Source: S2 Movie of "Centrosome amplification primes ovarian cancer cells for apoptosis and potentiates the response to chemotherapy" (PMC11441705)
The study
The authors use an inducible PLK4 overexpression system to give the human epithelial ovarian cancer cell line OVCAR8 extra centrosomes, then follow single cells and their descendants by live imaging, with or without chemotherapy, to test how centrosome number affects division and cell fate.

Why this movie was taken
It shows the cells without chemotherapy, as the reference for the drug-treated movies. Left panel: PLK4Ctl, cells pre-exposed to DMSO (control). Right panel: PLK4OE, cells pre-exposed to doxycycline (1 µg/ml) to induce PLK4 overexpression. Pre-exposure lasted 72 h; cells were then replated without doxycycline before filming. Brightfield is gray; H2B-RFP, which labels chromatin, is yellow and is used to follow chromosomes in mitosis and the chromatin compaction of dying cells. Centrosomes are not labelled. Spinning-disk microscope, 20× objective, one image every 10 min; printed clock 00:00 to 72:00 h. Scale bar 50 µm.

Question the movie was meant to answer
Without chemotherapy, how do control and PLK4-overexpressing cells compare in proliferation, division and survival over 72 h?

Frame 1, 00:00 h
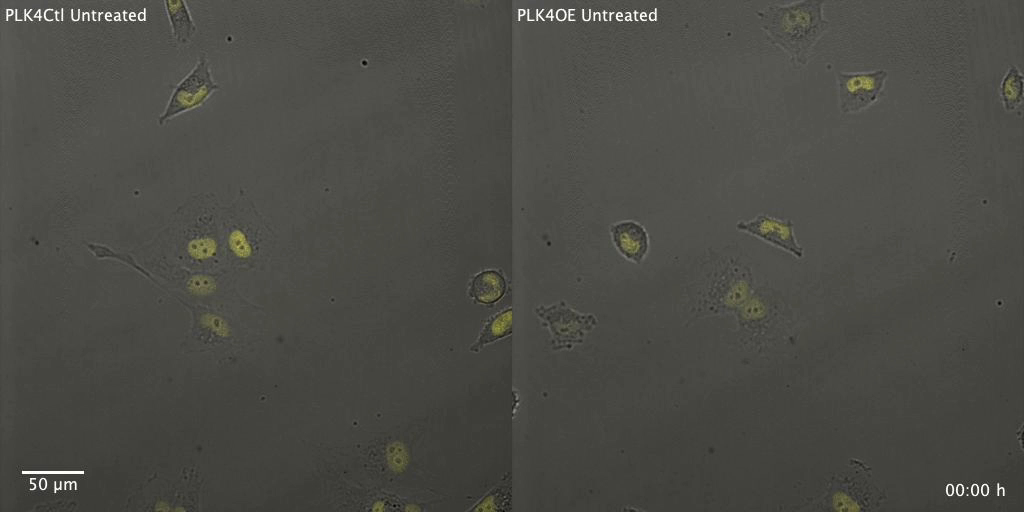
OVCAR8 cells normally duplicate their centrosome once per cycle, so that two centrosomes organise a bipolar spindle. PLK4 is the kinase that starts centriole assembly, and in excess it makes several new centrioles per parent. Known consequences in other cells are multipolar spindles, or extra centrosomes clustered into two poles, with slower mitosis and missegregation. Doxycycline is now gone, but centrosomes already made should persist and be shared out at division. The movie asks how well such cells proliferate and survive without drug. Centrosomes are unlabelled, so their number must be inferred from how chromosomes behave.

Both populations begin sparse, with ample room to grow; counting those cut by the field edge, there are about thirteen control and about ten PLK4OE cells, so the controls start slightly ahead. Nearly all are in interphase: H2B-RFP fills smooth nuclei interrupted by dark nucleoli, and I see no metaphase plate or separating chromosomes. Some cells are thinly spread while others are compact, probably reflecting uneven spreading after replating as well as this line's variability. One rounded control cell lacks clearly condensed chromosomes, so it may be poorly spread rather than mitotic. In the PLK4OE group, two touching nuclei lie within spread cytoplasm; they could be a binucleate cell after failed cytokinesis or two close neighbours. No difference between the populations is established yet.

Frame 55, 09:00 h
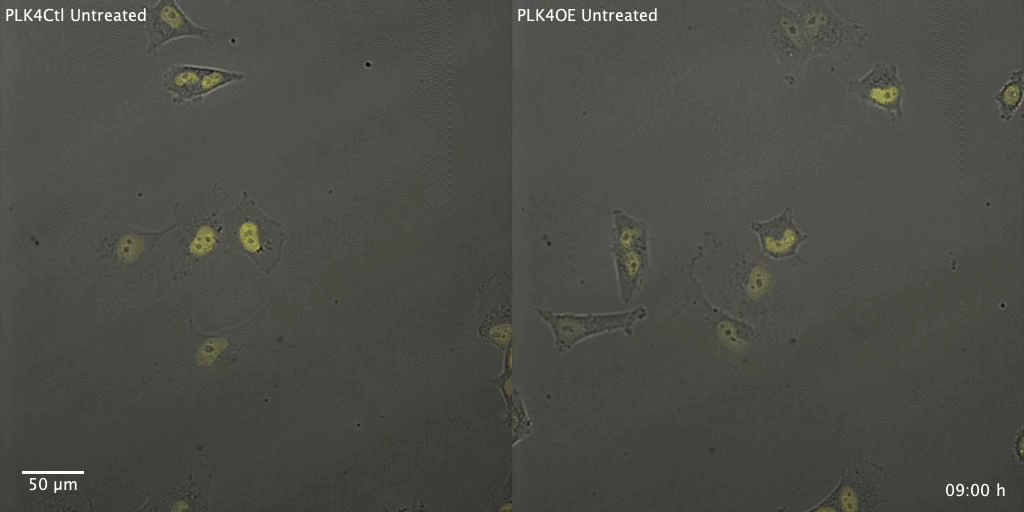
Cells in both populations enter and leave mitosis within the first hours, so PLK4-induced cells can still divide their chromosomes. A control cell rounds up by 01:30 and by 03:00 has cleaved into two touching daughters with compact chromatin. In PLK4OE, one rounded cell holds a straight metaphase plate by 01:40 and has pinched into two round daughters by 02:00; another separates two chromatin masses at 03:00 and has furrowed by 03:10. Those two-way splits suggest bipolar or clustered spindles, though centrosome number cannot be read from them.

All three pairs respread within about an hour, their nuclei decondense, and by 09:00 each contour appears to enclose two. Because each had visibly furrowed, sisters lying tightly together are likelier than failed cytokinesis, but a furrow that later regressed is possible; since the control shows this too, it cannot be assigned to extra centrosomes. The touching PLK4OE nuclei noted earlier have moved well apart with a cell edge between them, favouring neighbours over a binucleate cell. A control at the field edge also forms a straight plate at 03:10 and cleaves by 03:40. Other followed cells mostly migrate and remain in interphase, and I see no clear death.

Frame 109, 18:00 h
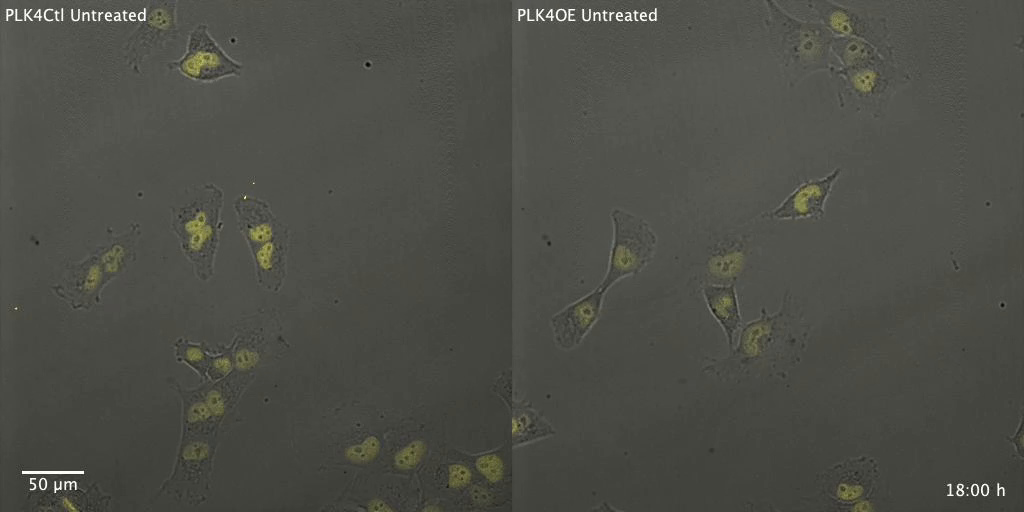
The control population goes through a burst of divisions while the PLK4OE cells mostly stay in interphase. One control cell, which moved in beside a neighbour, shows a compact straight metaphase plate at 13:30, as expected of a bipolar spindle. It and its rounded partner, then the three central control cells in turn, give paired nuclei by 18:00. These controls compact for only a frame or two of this sampling and then respread, so mitosis is probably brief.

In PLK4OE, I see one clear division: an upper cell yields two chromatin masses by 15:00, and its daughters lie well apart by 18:00. A cell with a C-shaped nucleus simply migrates without dividing. This could reflect slower cycling, perhaps p53-independent in this line, but so few cells and traffic across the field edge make it a hint only.

The earlier PLK4OE nuclear pairs have now separated into distinct cells, favouring tight sisters over failed cytokinesis; the upper control pair still shares one contour. I see no clear death.

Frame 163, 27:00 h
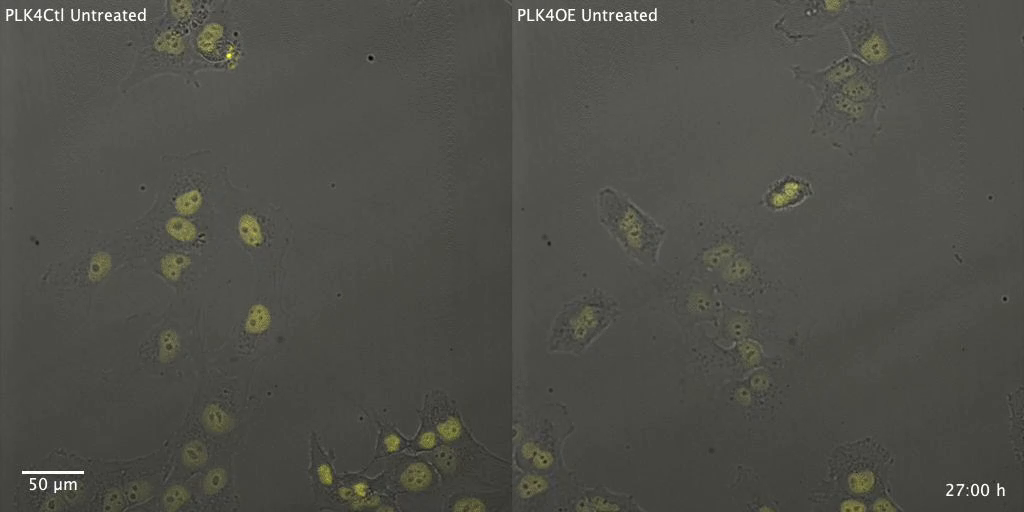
The PLK4OE population now has its own wave of divisions, so its quiet interval looks more like timing than arrest, but one of these mitoses is abnormal. The C-nucleus cell rounds by 21:20 and keeps its condensed chromosomes in a ring or irregular mass until 22:30 without ever showing a straight plate. It then blebs violently, and at 22:50 its chromatin is in two large masses, with a smaller piece left between them; by 24:00 they share one compact contour. Unclustered extra poles could do this, but I see no third daughter, and another spindle fault or a plate seen pole-on is possible.

In the central cluster three cells each divide in two, between 19:20 and 22:10, making six; one daughter carries a lobed or double nucleus, as missegregation can leave. Two neighbours form straight plates (24:00, 24:40) and pinch into round daughters by 24:30 and 25:00, which then flatten into one outline each, as tight sisters or after furrow regression.

Control sisters migrate apart, so shared contours mostly hid completed cytokinesis. In the upper pair, one nucleus collapses into intensely compact, fragmented chromatin with blebbing from 19:20, probably apoptosis, while the other survives, so these were two cells. Its remnants cling to the survivor, possibly engulfed. Straight plates at the lower edge at 26:40 have become small paired nuclei by 27:00.

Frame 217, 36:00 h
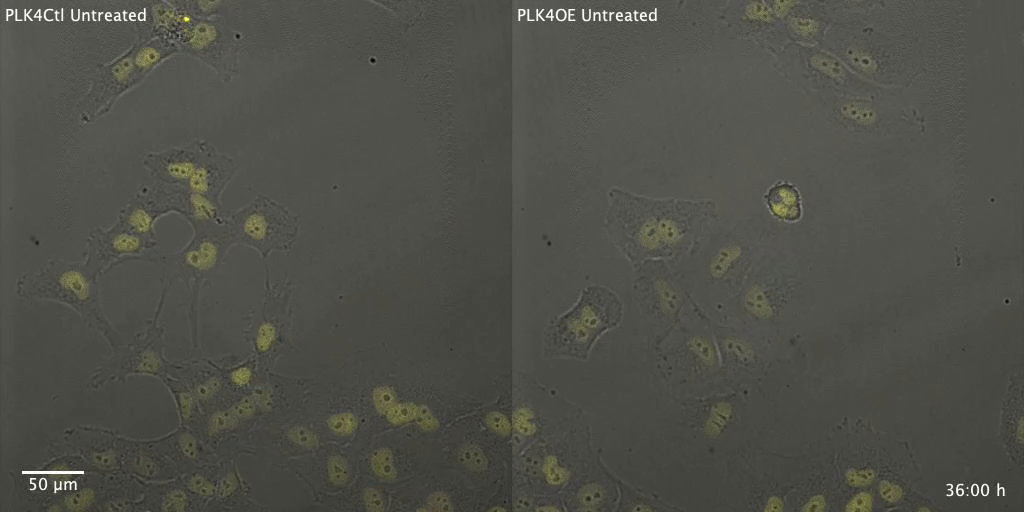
Three PLK4OE outlines keep two or more nuclei, or a deeply lobed one, for the whole nine hours, but they are not equivalent. Two of them had pinched into round daughters before flattening, so tight sisters or a regressed furrow are both possible; one now spreads out with its nuclei still side by side. The third is the cell that never showed a plate: it stays compact, blebs and holds two or three uneven nuclear lobes, and is the best candidate for a failed division, perhaps because extra centrosomes disturbed its spindle. In the central cluster, the daughter with the double nucleus now shows one deeply lobed nucleus, as missegregation can leave.

Other PLK4OE cells divide in two: one holds a straight plate until 30:00 and splits ten minutes later, and an upper cell shows two parallel anaphase plates at 33:00, both consistent with two functional poles. The rest of the central cluster spreads without clear mitosis.

Control cells keep cycling. Three of the seven central cells divide, one going from an intact nucleus at 34:00 to a cleaved telophase pair at 34:30, and the lower group becomes crowded. The apoptotic remnant shrinks beside living cells, and I see no new death in either population.

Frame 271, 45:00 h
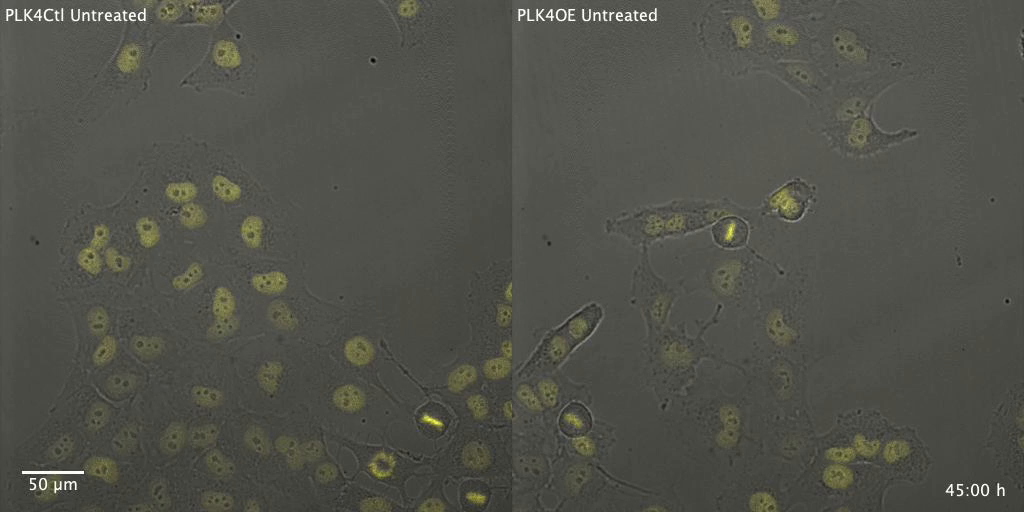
The control cells are knitting into a nearly continuous sheet, because new daughters spread and migrate into the gaps. In the central opening, two slender sisters with compact nuclei at 37:30 have flattened by 39:00, and the space closes; another pair on its flank respreads by 40:30. At 45:00 three lower control cells are in mitosis together: two have straight metaphase plates, and the third's chromosome ring is probably a spindle seen pole-on rather than an abnormal one.

The PLK4OE population also divides repeatedly, though its field holds fewer nuclei, about 36 against 56. A cell whose condensed chromosomes are irregular at 42:00 has a straight plate ten minutes later and two daughters by 42:40, so the irregular figure was probably prometaphase. The spread pair proves to be two sister cells: their nuclei move apart by 42:00, then one forms its own plate at 44:00 and divides, and the other holds a plate at 45:00. Failed cytokinesis is therefore unlikely there. The left compact outline still holds two nuclei and remains undecided between tight sisters and a regressed furrow. The rounded multilobed cell persists with a ruffled edge but no chromatin collapse, and the lobed nucleus in the central cluster stays in interphase. I see no clear new death.

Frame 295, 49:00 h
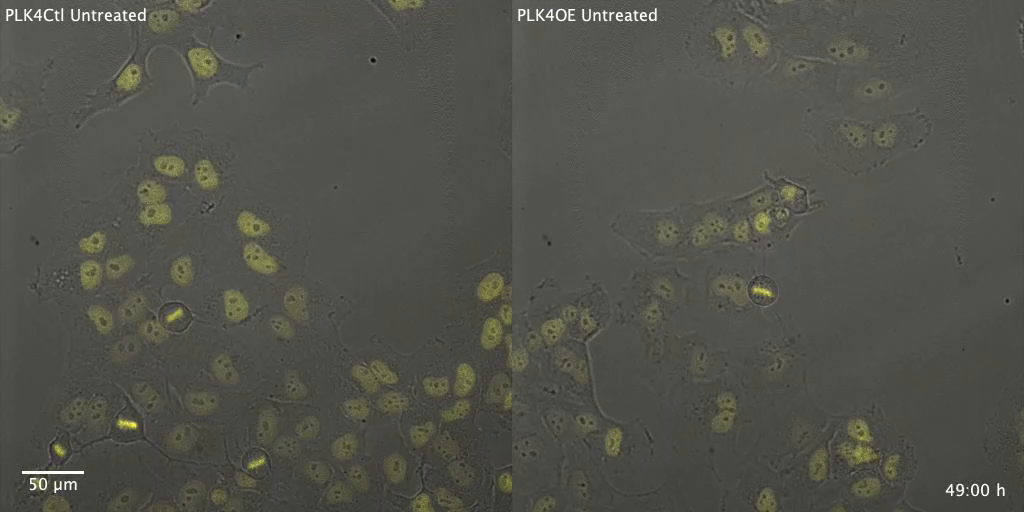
The PLK4OE cells are in a busy wave of division, so the sparser population is not arrested. In other cells extra centrosomes activate p53 through the PIDDosome and stop the cycle (PMC5287111); OVCAR8 models a cancer in which about 96% of tumours carry TP53 mutations (PMC5078053), so this brake is probably missing. Both plates of 45:00 split into two daughters by 45:40, and an upper cell furrows by 45:50; its two nuclei still share an outline at 49:00, probably as tight sisters. Another cell goes from irregular condensed chromosomes at 48:20 to a straight plate at 49:00. I see no multipolar figure; extra centrosomes, where present, are probably clustered. After a mitosis in the lower cluster, one irregular chromatin mass remains, either overlapping nuclei or a misshapen one.

The left compact pair was two sister cells, not one binucleate cell: each rounds separately, forms its own plate by 45:40 and cleaves by 46:10, giving four daughters. The rounded multilobed cell flattens into two bodies by 48:00, each with a brightly labelled nucleus, and a refractile round body appears between them by 49:00.

Control cells divide briskly: two neighbours become four nuclei between 46:20 and 48:20. The ring cell forms a straight plate at 45:20 and splits by 45:40, and new straight plates form by 49:00. I see no clear death.

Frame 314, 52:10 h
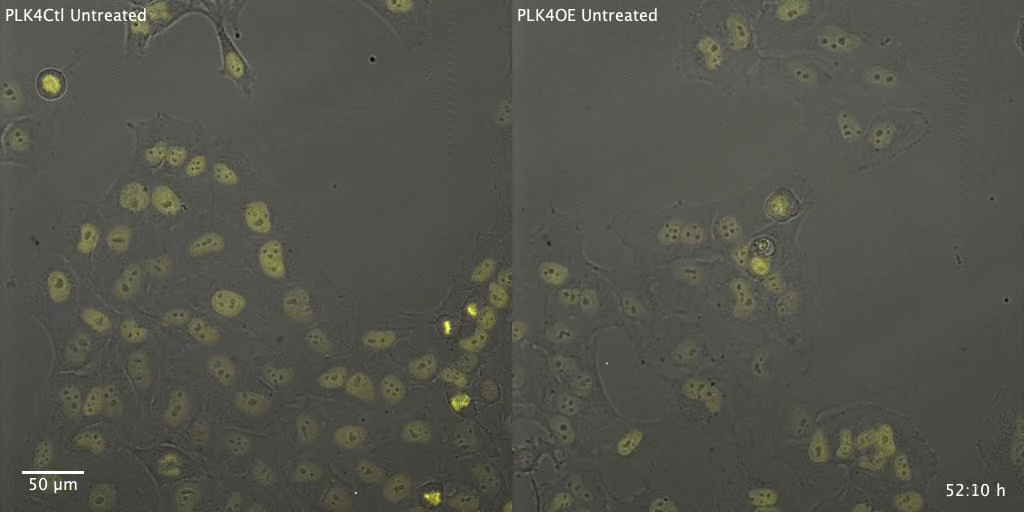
Both populations are dividing through two functional poles, and the timing of one control shows how fast this can be. At the free edge of the sheet, two neighbouring control cells are in interphase at 50:00, hold straight plates at 50:40 and give four small nuclei by 51:10. Their daughters then spread a lamella into open space; their synchrony suggests they are sisters. Not every control is so quick: a slender migrating cell rounds up by 51:10 but still has unsegregated chromosomes an hour later, so one slow mitosis cannot by itself imply extra centrosomes.

The PLK4OE plate of 49:00 becomes two daughters by 49:30, which respread by 50:00. In the lower cluster, two parallel anaphase plates appear at 49:30, so the irregular mass I called overlapping or misshapen was probably a cell in prometaphase. Clustered extra centrosomes would fit, but so would a normal pair.

One upper PLK4OE cell rounds without a clear plate, perhaps entering mitosis. A neighbouring refractile round body may be a dying or engulfed cell; I see no clear chromatin collapse.

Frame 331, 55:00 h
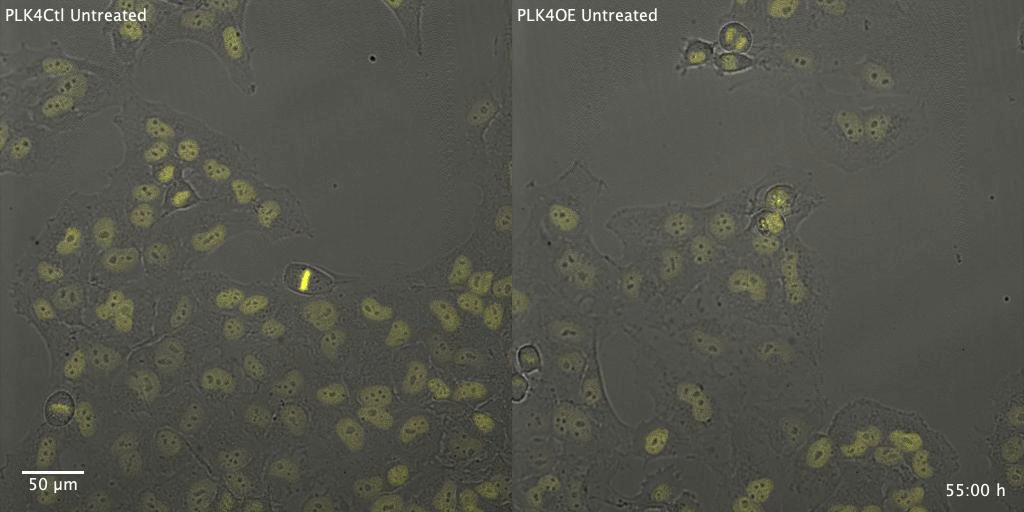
The control sheet is in a burst of fast, bipolar divisions. Two neighbouring cells hold straight plates at 53:40, have cleaved by 54:00, and their daughters are reforming nuclei by 54:30. Another near the tip goes from plate to separate daughters between 54:30 and 55:00, while an edge cell forms its plate over the same half hour. The control rounded at 52:10 also divides in two by 52:40.

PLK4OE cells divide at similar speed when they succeed. In the upper group, a cell with a straight plate at 54:30 gives two compact daughters by 54:50, while its neighbour then forms a plate and at 55:00 holds two parallel masses, as in anaphase. Clustered or normal centrosomes fit equally well.

The upper PLK4OE cell I thought might be entering mitosis has now been rounded for more than four hours, since about 50:20, without a visible plate, so mitotic entry is doubtful; it is one of the two brightly labelled cells that came from the multilobed one. Poor adhesion or early stress are likelier. Beside it, the refractile body breaks into fragments and an adjacent cell, its likely sister, rounds with uneven, bright chromatin, suggesting debris uptake, death or mitotic entry.

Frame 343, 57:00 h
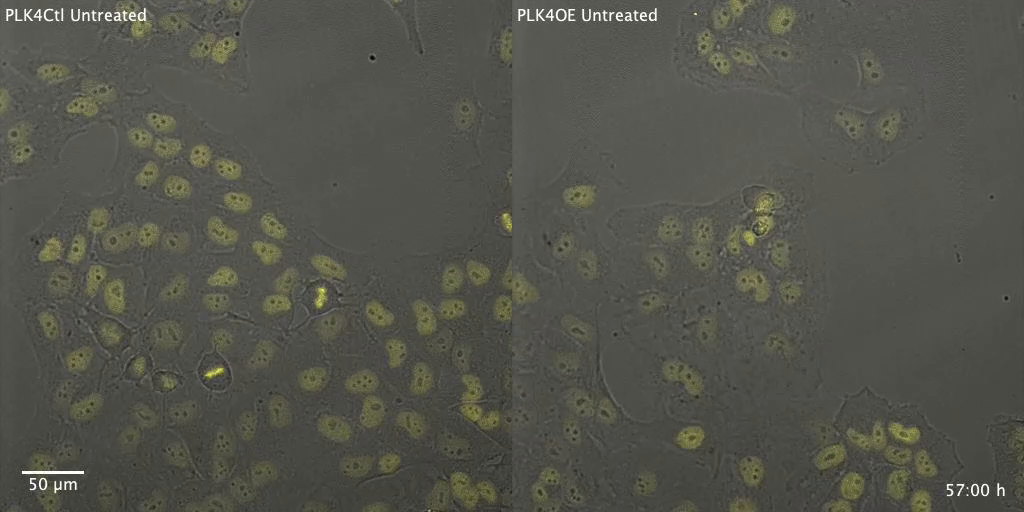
The rounded PLK4OE cell beside the refractile debris proves able to divide: its chromatin condenses by 55:20, forms a straight plate by 55:40 that turns by 56:00, and splits into two compact masses by 56:20. Its uneven chromatin at 55:00 was therefore probably mitotic entry, not death as I suggested. Two clustered poles or a normal pair would both produce this split. Its rounded neighbour still shows no plate, so delay, stress or poor adhesion remain open. In the upper PLK4OE group, the dividing cells flatten with decondensed nuclei by 56:00 and share a spreading lamella, so their mitoses were productive.

Control cells keep converting divisions into cover. The edge plate cleaves by 55:20, and its daughters flatten into the margin within 20 minutes, helping close the notch. A deeper cell holds its plate from 56:00, separates chromosomes at 56:40 and has cleaved by 57:00, while two neighbours align theirs. I see no clear chromatin collapse in either population.

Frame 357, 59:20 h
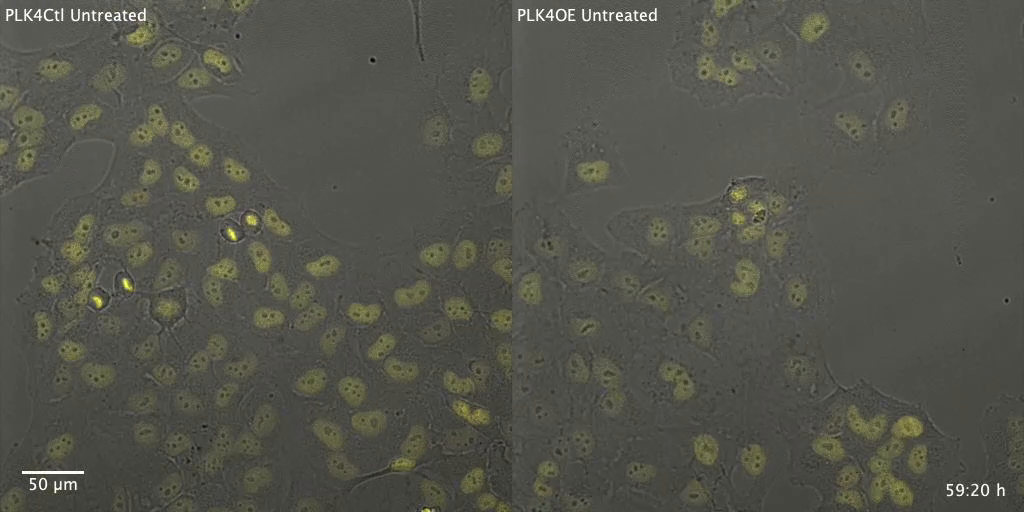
Control cells keep adding daughters to the sheet, completing bipolar mitosis within about an hour. The notch-edge cell's uneven plate at 57:00 tightens and turns by 57:20, and two decondensed nuclei replace it by 57:50. Two other control plates at 59:00 have become separated, still-compact daughter pairs by 59:20, while a rounded cell beside one of them appears to be entering mitosis.

PLK4OE cells also divide promptly in the lower cluster. One has clumped chromosomes at 57:20, a straight plate at 57:50 and two parallel anaphase masses at 58:10; a neighbour follows, and none remains condensed by 59:00. Alignment into a single plate fits clustered extra centrosomes or a normal pair.

Away from that cluster, PLK4OE cells are mostly in interphase. The cell with the lobed or double nucleus is the daughter born near 20:00: it has not condensed its chromatin since, about 39 h, and its nucleus has roughly doubled in area while its neighbours kept dividing. It has probably left the cycle or is replicating DNA without dividing, after missegregation or a failed division. Beside the refractile debris, a body with dark vesicles and patchy H2B-RFP lies among small nuclei, probably dying or engulfed material, although I see no fresh chromatin collapse.

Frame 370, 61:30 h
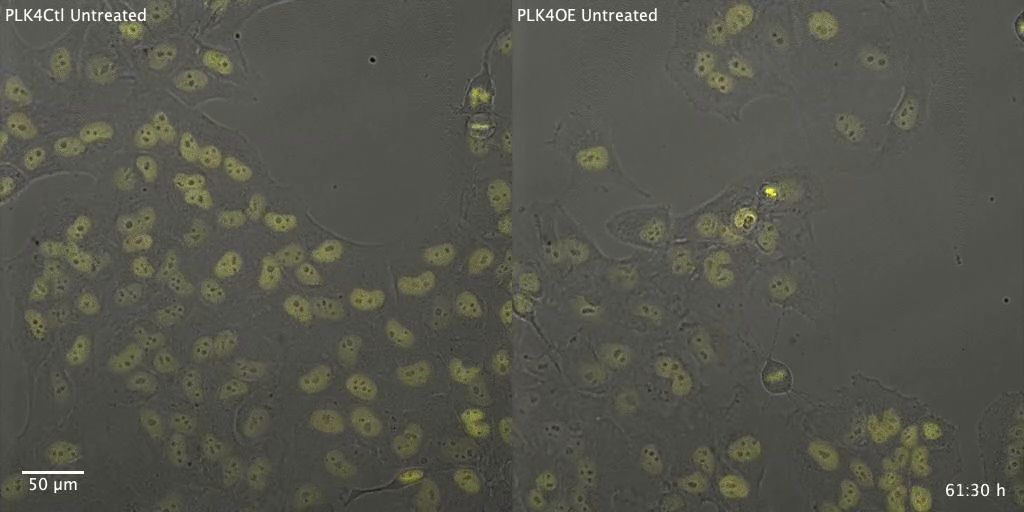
The PLK4OE population is still dividing, but it now shows its first convincing death, and the victim is the long-rounded cell. Beside the refractile debris its nucleus stays put and brightens abruptly between 60:00 and 60:20, then shrinks to a tiny, intensely compact H2B-RFP mass by 61:30. The total H2B-RFP signal barely changes, so the chromatin has condensed rather than gained material, and in ten rounded hours the cell never formed a plate or split; apoptosis from interphase is more likely than death in mitosis. It came from the multilobed cell whose earlier mitosis lacked a plate, so inherited chromosome errors are a possible cause. A nearby ring of H2B-RFP around a dark core could be a nucleus bent around engulfed debris.

Elsewhere, PLK4OE cells divide in two. A lower-cluster cell condenses at 59:40, straightens its plate by 60:20 and separates by 60:50; another goes from plate to daughters between 60:50 and 61:10. A third rounds by 60:50 and still holds an unsplit plate at 61:30. The lobed nuclear pair persists.

The rounded control cell noted earlier is indeed mitotic, separating by 60:20. Another control plate also remains unsplit from 60:50 to 61:30, so such a hold is not specific to PLK4OE.

